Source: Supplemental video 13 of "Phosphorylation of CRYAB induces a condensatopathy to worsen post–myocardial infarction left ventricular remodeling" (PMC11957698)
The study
The authors study CRYAB (αB-crystallin), a chaperone protein abundant in heart muscle cells, and ask whether phosphorylation at serine 59 changes how it phase separates. They use human heart tissue, mice and cultured cells, and test the compound 25-hydroxycholesterol (25-HC).

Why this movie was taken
It belongs to a live optoDroplet test of the phosphomimetic mutant S59D (serine 59 changed to aspartate) with 25-HC or diluent. HEK293A cells were transfected with CRYAB S59D fused to mCherry and Cry2, a plant protein that responds to blue light. Red is mCherry, marking the fusion protein. Confocal imaging used a 488 nm laser to activate Cry2 and a 561 nm laser to image mCherry, about 24 h after transfection; the paper measures from 0 to 300 s of light. Single panel, scale bar 20 µm, no printed clock. The frames do not say whether this cell had diluent or 25-HC; file order suggests diluent, but this is unsure.

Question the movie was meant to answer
How is the red fusion protein distributed in the cell, and do the number, size or shape of any bright bodies change during blue light?

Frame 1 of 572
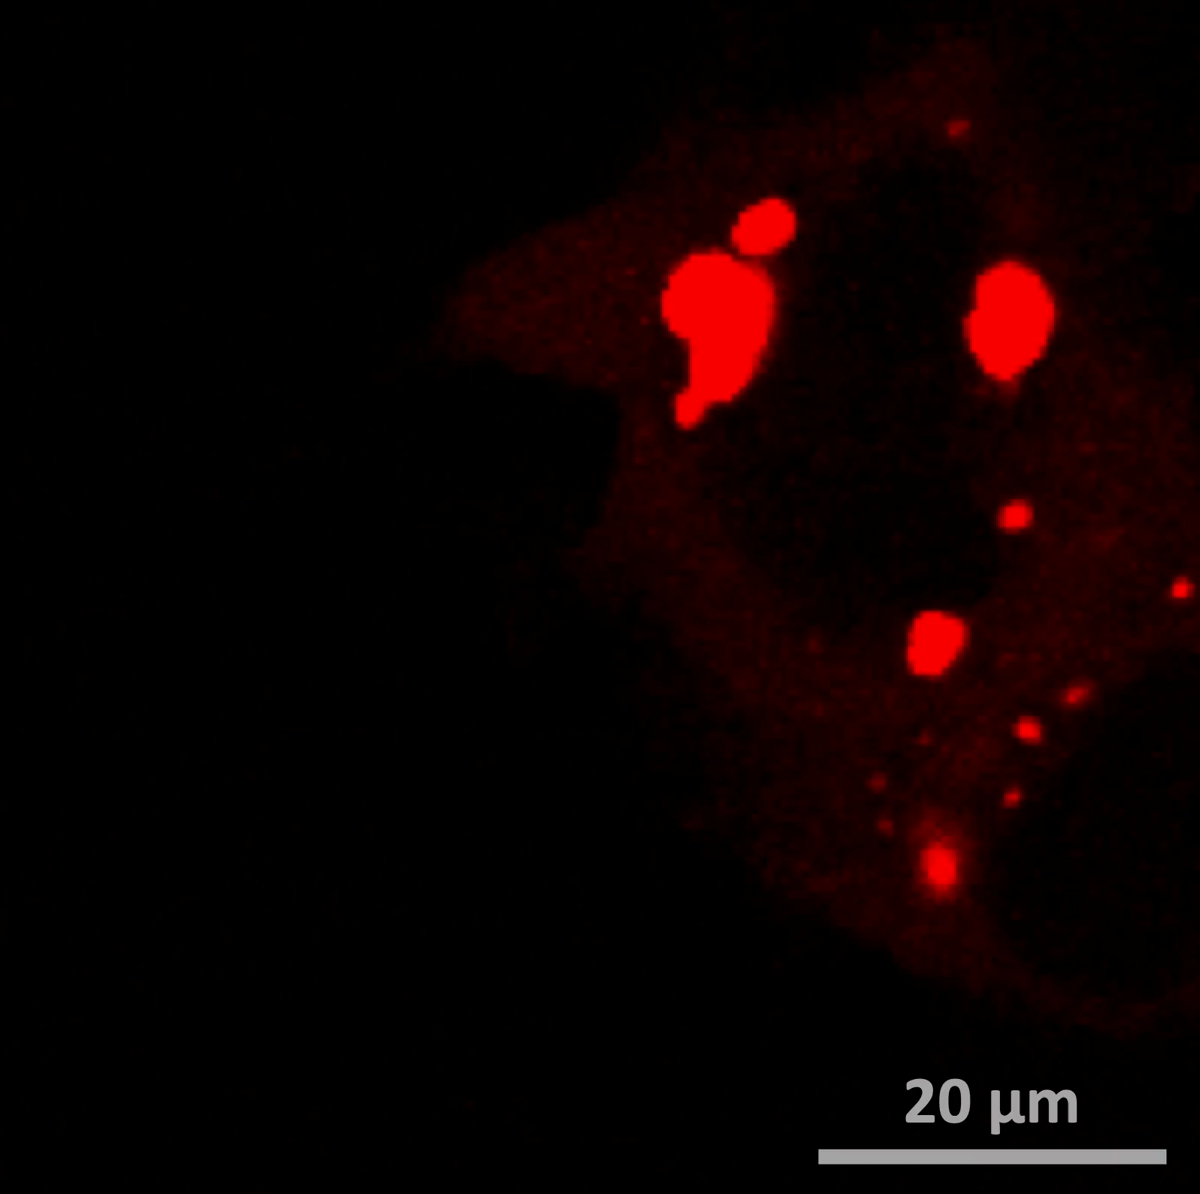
CRYAB is a small heat-shock protein that assembles into dynamic oligomers and holds misfolding clients in solution. Here the S59D mutant, which mimics phosphorylation at serine 59, is fused to mCherry and Cry2. Blue light makes Cry2 self-associate, raising CRYAB's effective valency, so the assay asks how readily the mutant condenses, and whether its bodies then grow, fuse and round up like liquid or hold their shape like a gel or solid. 25-HC is tested for its effect on this behaviour; which treatment this cell received is not stated.

The fusion protein has already demixed at the start of the recording. A faint dilute pool fills the cytoplasm, while the large dark area, probably the nucleus, is largely free of it. Much of the protein sits in dense bodies, with several large ones around that area, the biggest about 6 by 10 µm, and a scatter of puncta around 1–2 µm or less. Overexpression, the S59D change or earlier light exposure could each have seeded them. The largest body is lobed with a narrow tail, and a smaller one lies against it, suggesting incomplete coalescence or a stiff, aggregate-like material; one frame cannot separate these. The large bodies are saturated, so their internal concentration cannot be read.

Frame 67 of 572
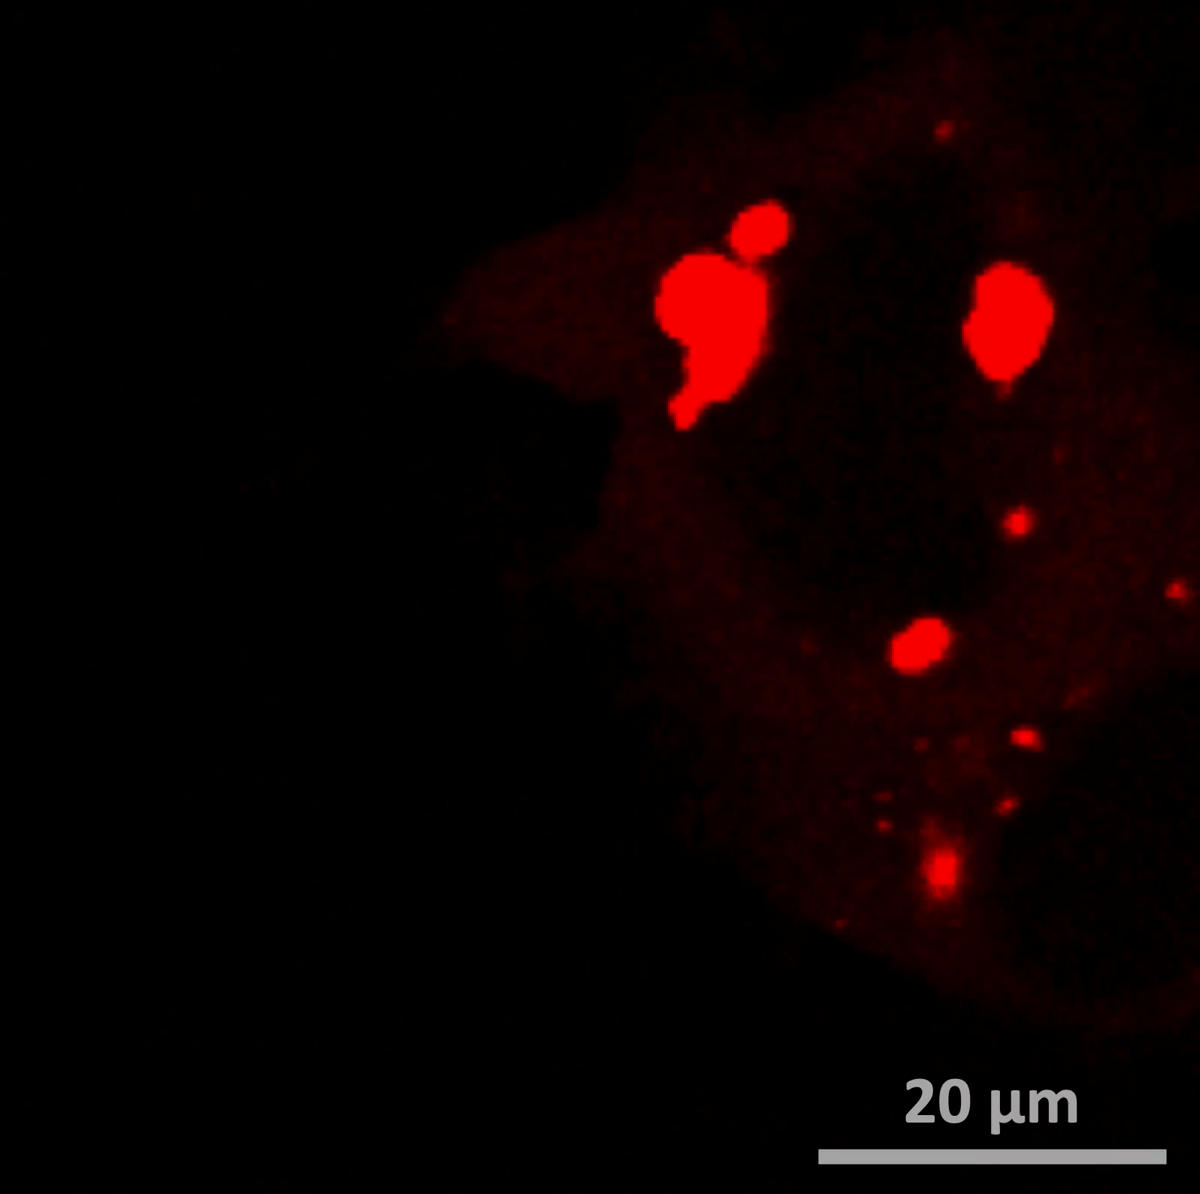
The bodies behave as stiff, already mature assemblies: they are carried about but barely remodel. The largest keeps its lobes and narrow tail, and its smaller neighbour now touches it more closely but remains distinct, with a notch between them. Fluid droplets of this size usually round up or merge within seconds to minutes, so the persistent lobes favour a gel-like or solid interior, though the interval's real length is unknown and saturation could hide internal boundaries.

The body below the probable nucleus shifts by just under 1 µm and gradually changes from a compact to an oblique, elongated outline. This is probably rotation or tilting through the optical section, although deformation by surrounding cytoplasm is possible.

Blue light has triggered no obvious burst of new puncta from the dilute pool. Most small bodies persist with slight jostling, while one beside the lower dark area fades progressively; it may be leaving focus, bleaching or dissolving, and no fusion accompanies its loss.

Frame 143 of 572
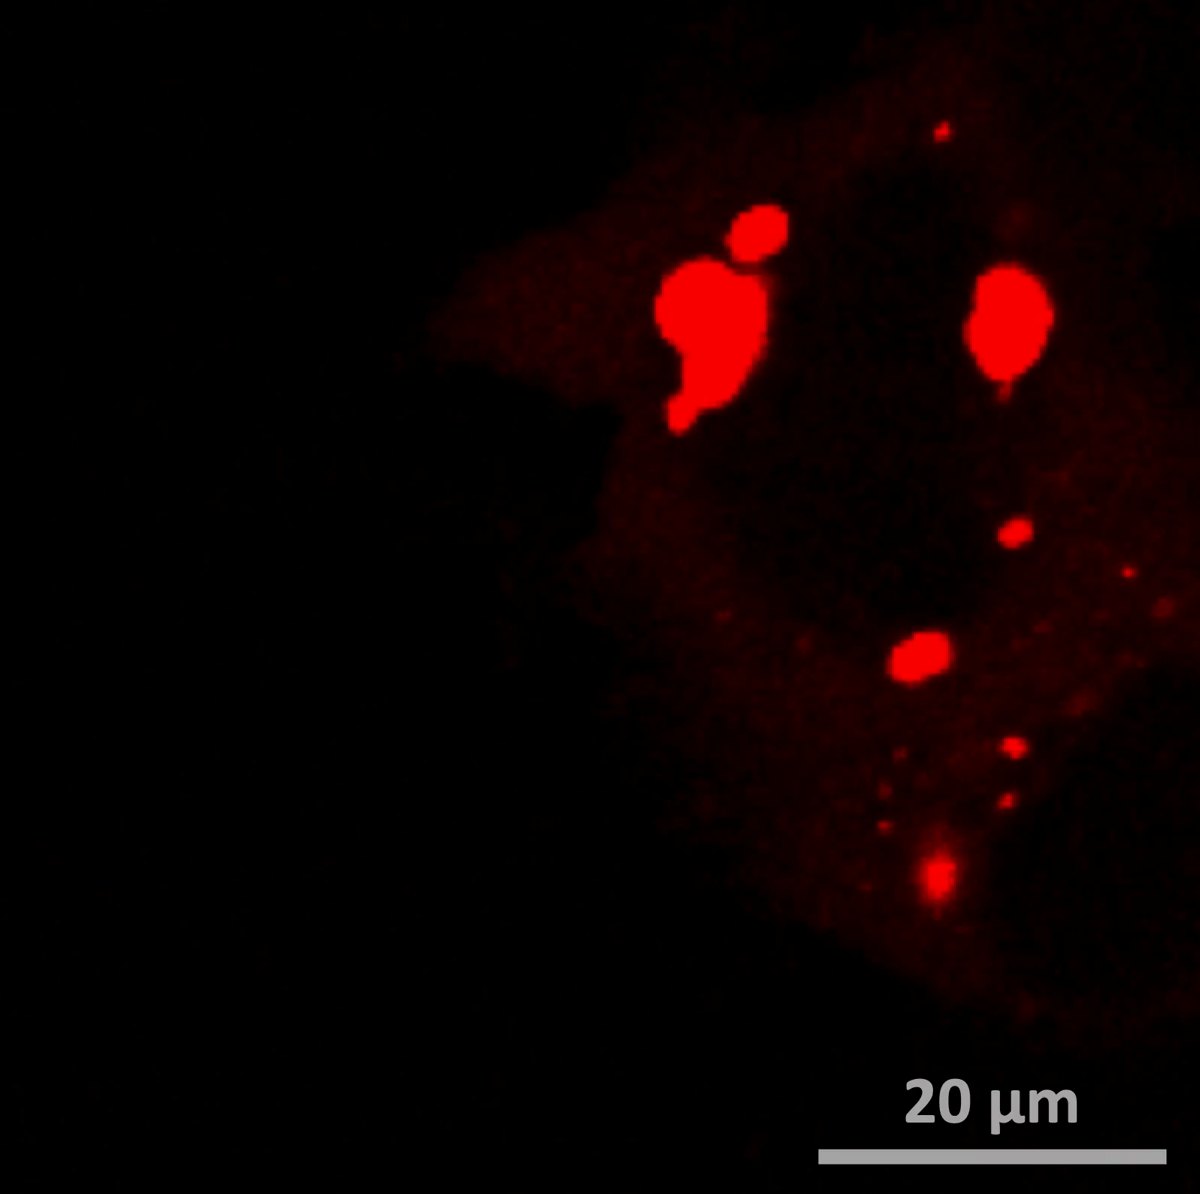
The large S59D bodies still fail to coalesce, and their contact now loosens. A thin dark gap separates the largest body from the smaller neighbour that touched it, with no neck drawn out between them. Fluid droplets in contact would usually fuse, so this supports the earlier reading of a gel-like or solid material, or at least a surface that resists merging; the two may never have been truly joined. The lobes and tail also persist.

The bodies along the lower edge of the probable nucleus drift together, roughly 0.5 µm away from it, keeping nearly the same outlines. Shared movement suggests they are carried by cytoplasm or a slight shift of the nucleus.

Among the small bodies, one punctum appears in the cytoplasm beside the nucleus early in the interval and then persists, while a nearby one dims and blurs. Light-driven nucleation could explain the first, but movement through the focal plane could explain both. Blue light still produces no widespread wave of condensation.

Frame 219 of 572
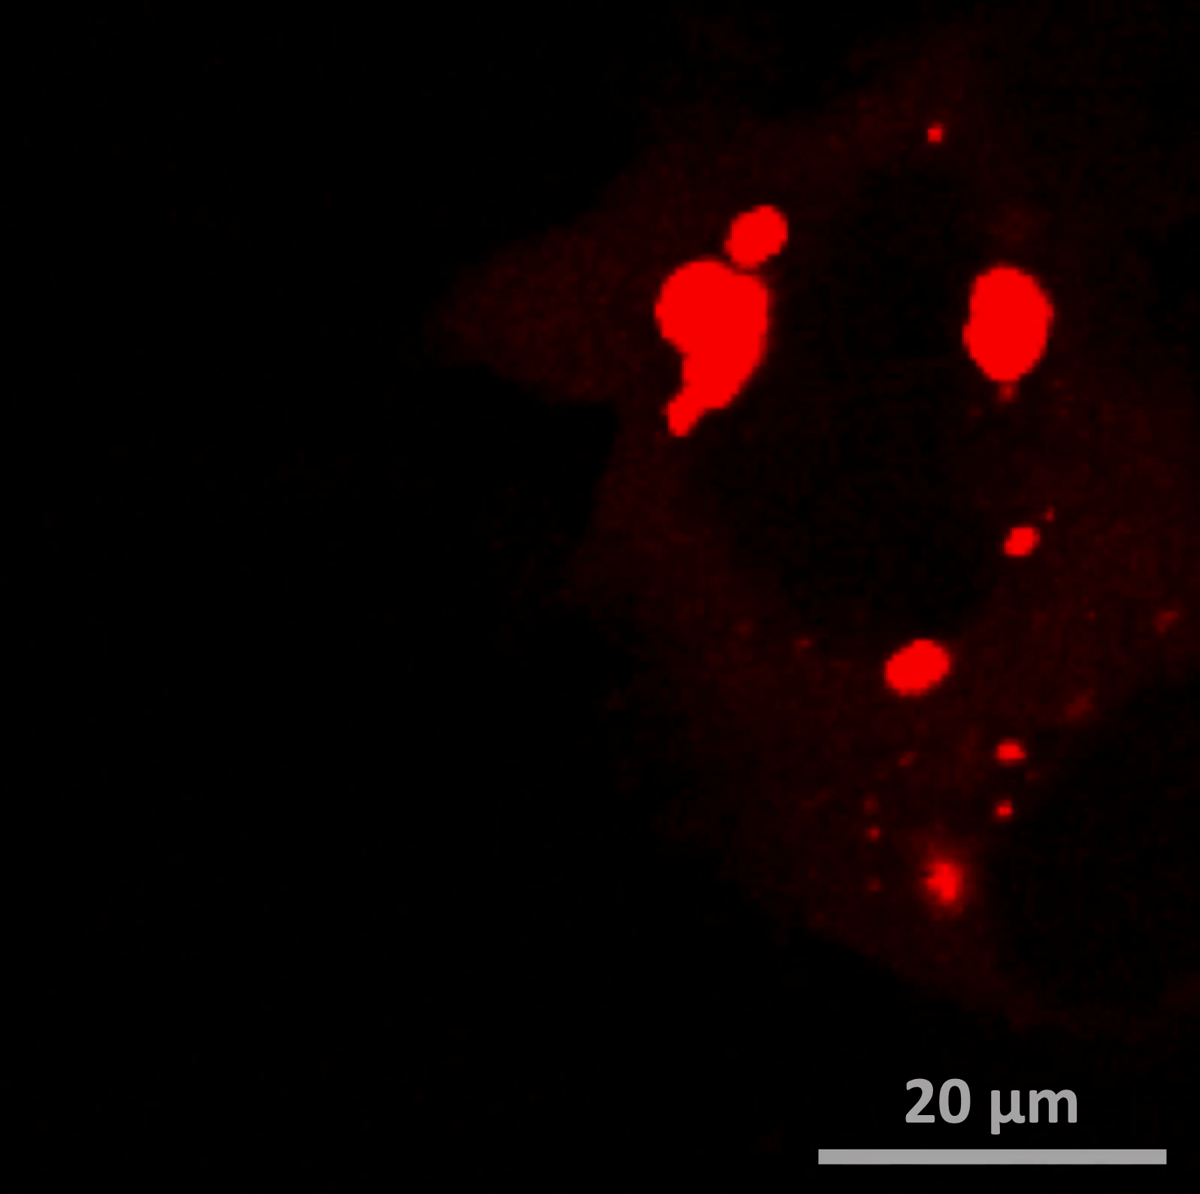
The S59D assemblies keep moving without merging, so transport and crowding, rather than liquid coalescence, still dominate. A small punctum beside the nucleus approaches a larger body on its edge, closing from roughly 4 to 2 µm, but the two stay separate. Its jittery path fits diffusion or cytoplasmic drift, with no evidence for motor-driven delivery.

The largest body keeps its lobes and tail. The gap to its neighbour stays darkest early in the interval, then partly fills again without a clear neck forming. The gap seen earlier therefore probably reflects small relative movements rather than steady separation. Bodies along the lower nuclear edge move about another 0.6 µm away from the nucleus, extending their shared drift. The one directly below it looks slightly smoother, too little to show liquid relaxation.

Near the cell's right side, one punctum dims and disappears without visible fusion. The body beside the lower dark area that had faded earlier returns weakly in the same place, then dims again before the interval ends. A return to the same place fits movement through focus better than dissolution and fresh nucleation. Blue light still causes no obvious rise in body number, and no large body clearly grows.

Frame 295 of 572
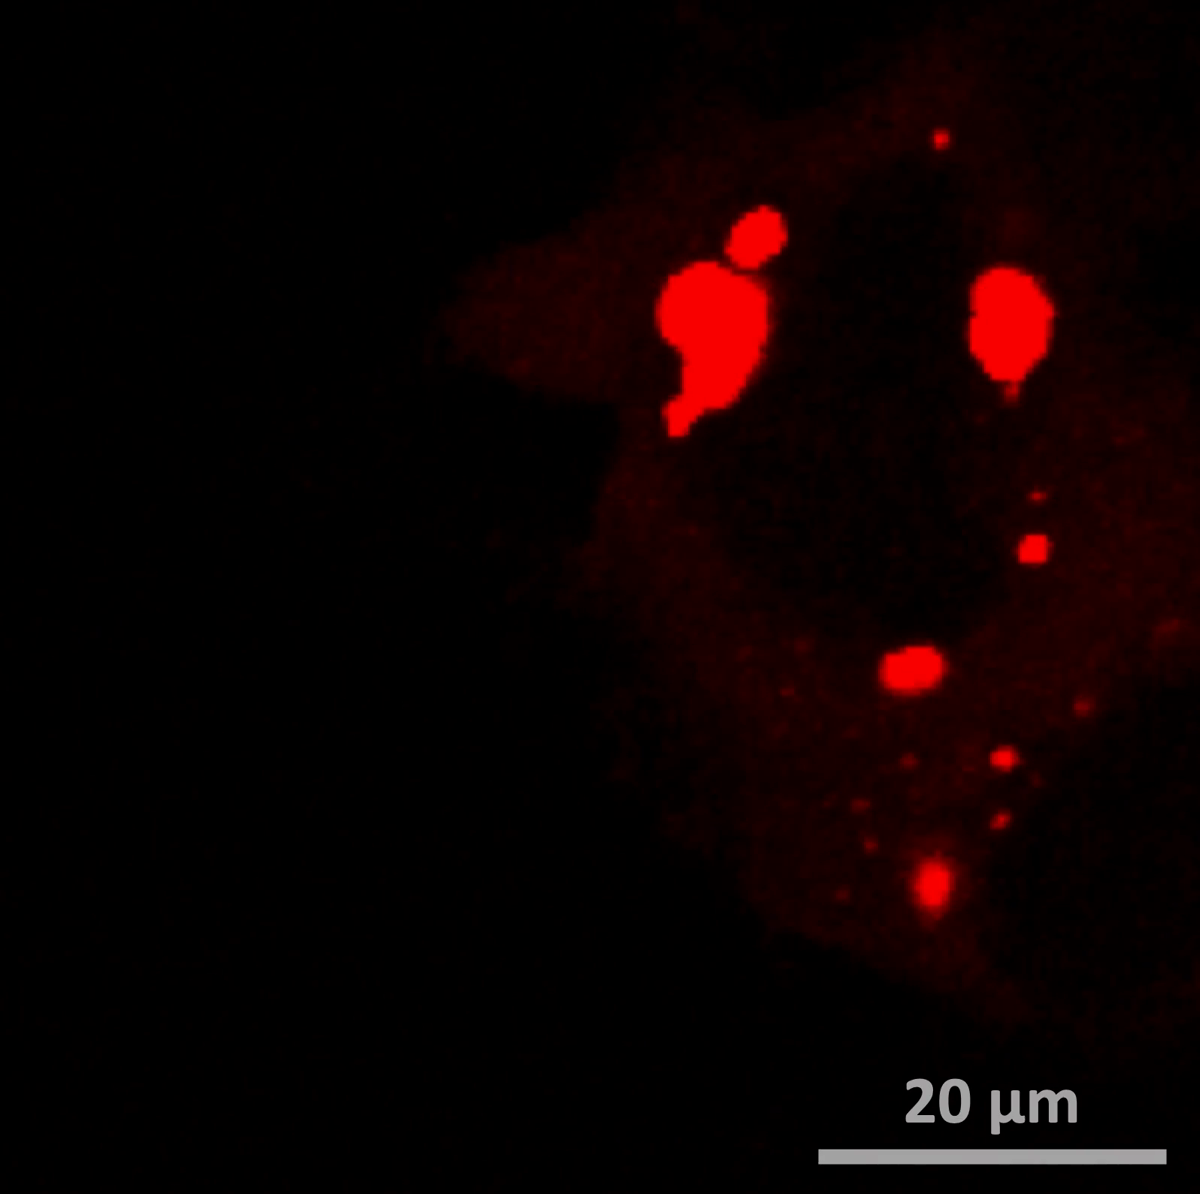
The small S59D bodies now meet closely and still part. The punctum that had closed on the body at the nuclear edge swings around its upper side and comes to about 1.7 µm centre to centre, where the two outlines abut and can barely be told apart, then separates to about 3 µm. The approach noted earlier was therefore a passing encounter, as expected for diffusion in moving cytoplasm. Parting after such a close approach fits surfaces that do not readily merge, but the two may have passed at different depths, and the contact was brief. The larger partner itself shifts by nearly 1 µm.

The body below the nucleus turns from oblique to nearly horizontal at about the same size, supporting rotation of a cohesive assembly. The largest body keeps its lobes and tail, with only a slight bend at the tail, and its neighbour stays separate, so the stiff-material reading holds.

The hazy lowest body becomes smoother and more compact, and the faded body beside the lower dark area sharpens slightly. Condensation is possible, but movement into focus is equally plausible. Blue light still adds no clear wave of new bodies.

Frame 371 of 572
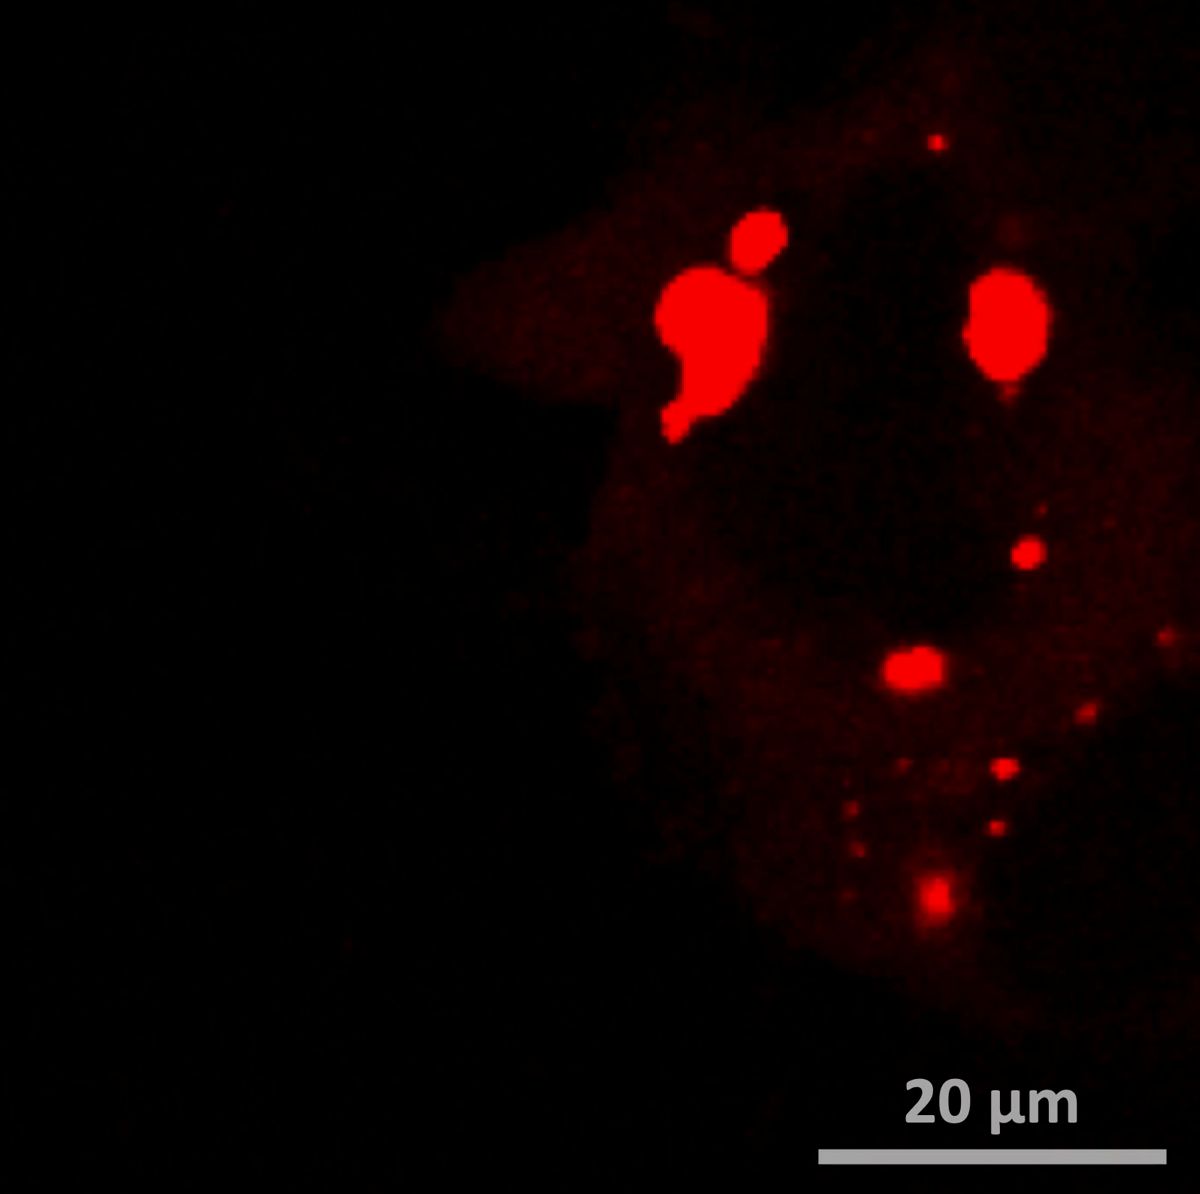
The S59D assemblies remain in a slow, non-coalescing state, and most of what changes is position. The largest body keeps its lobes and tail, and its neighbour stays distinct beside it, extending the evidence for a stiff interior or a merger-resistant surface. Several bodies in the lower cytoplasm shift by about 0.4–0.8 µm away from the nucleus, while the body just below the nucleus barely moves. This probably reflects local cytoplasmic flow or cell-shape change rather than whole-cell drift.

The lowest body loses brightness and its sharp core late in the interval, reversing its earlier compaction. Movement through focus now looks more likely than condensation for that body, though partial dispersal remains possible. Meanwhile, two faint patches sharpen: one at the right edge becomes a small punctum, and the once-faded body beside the lower dark area keeps regaining brightness. One region dimming while another sharpens would fit a tilt or depth shift of the cytoplasm; local condensation cannot be excluded.

The body at the nuclear edge lengthens briefly, then looks rounder again. That could be rotation or slight relaxation. The punctum beside it dims about 2.5 µm away without contact, so it is not absorbed. Light still drives no general rise in body number.

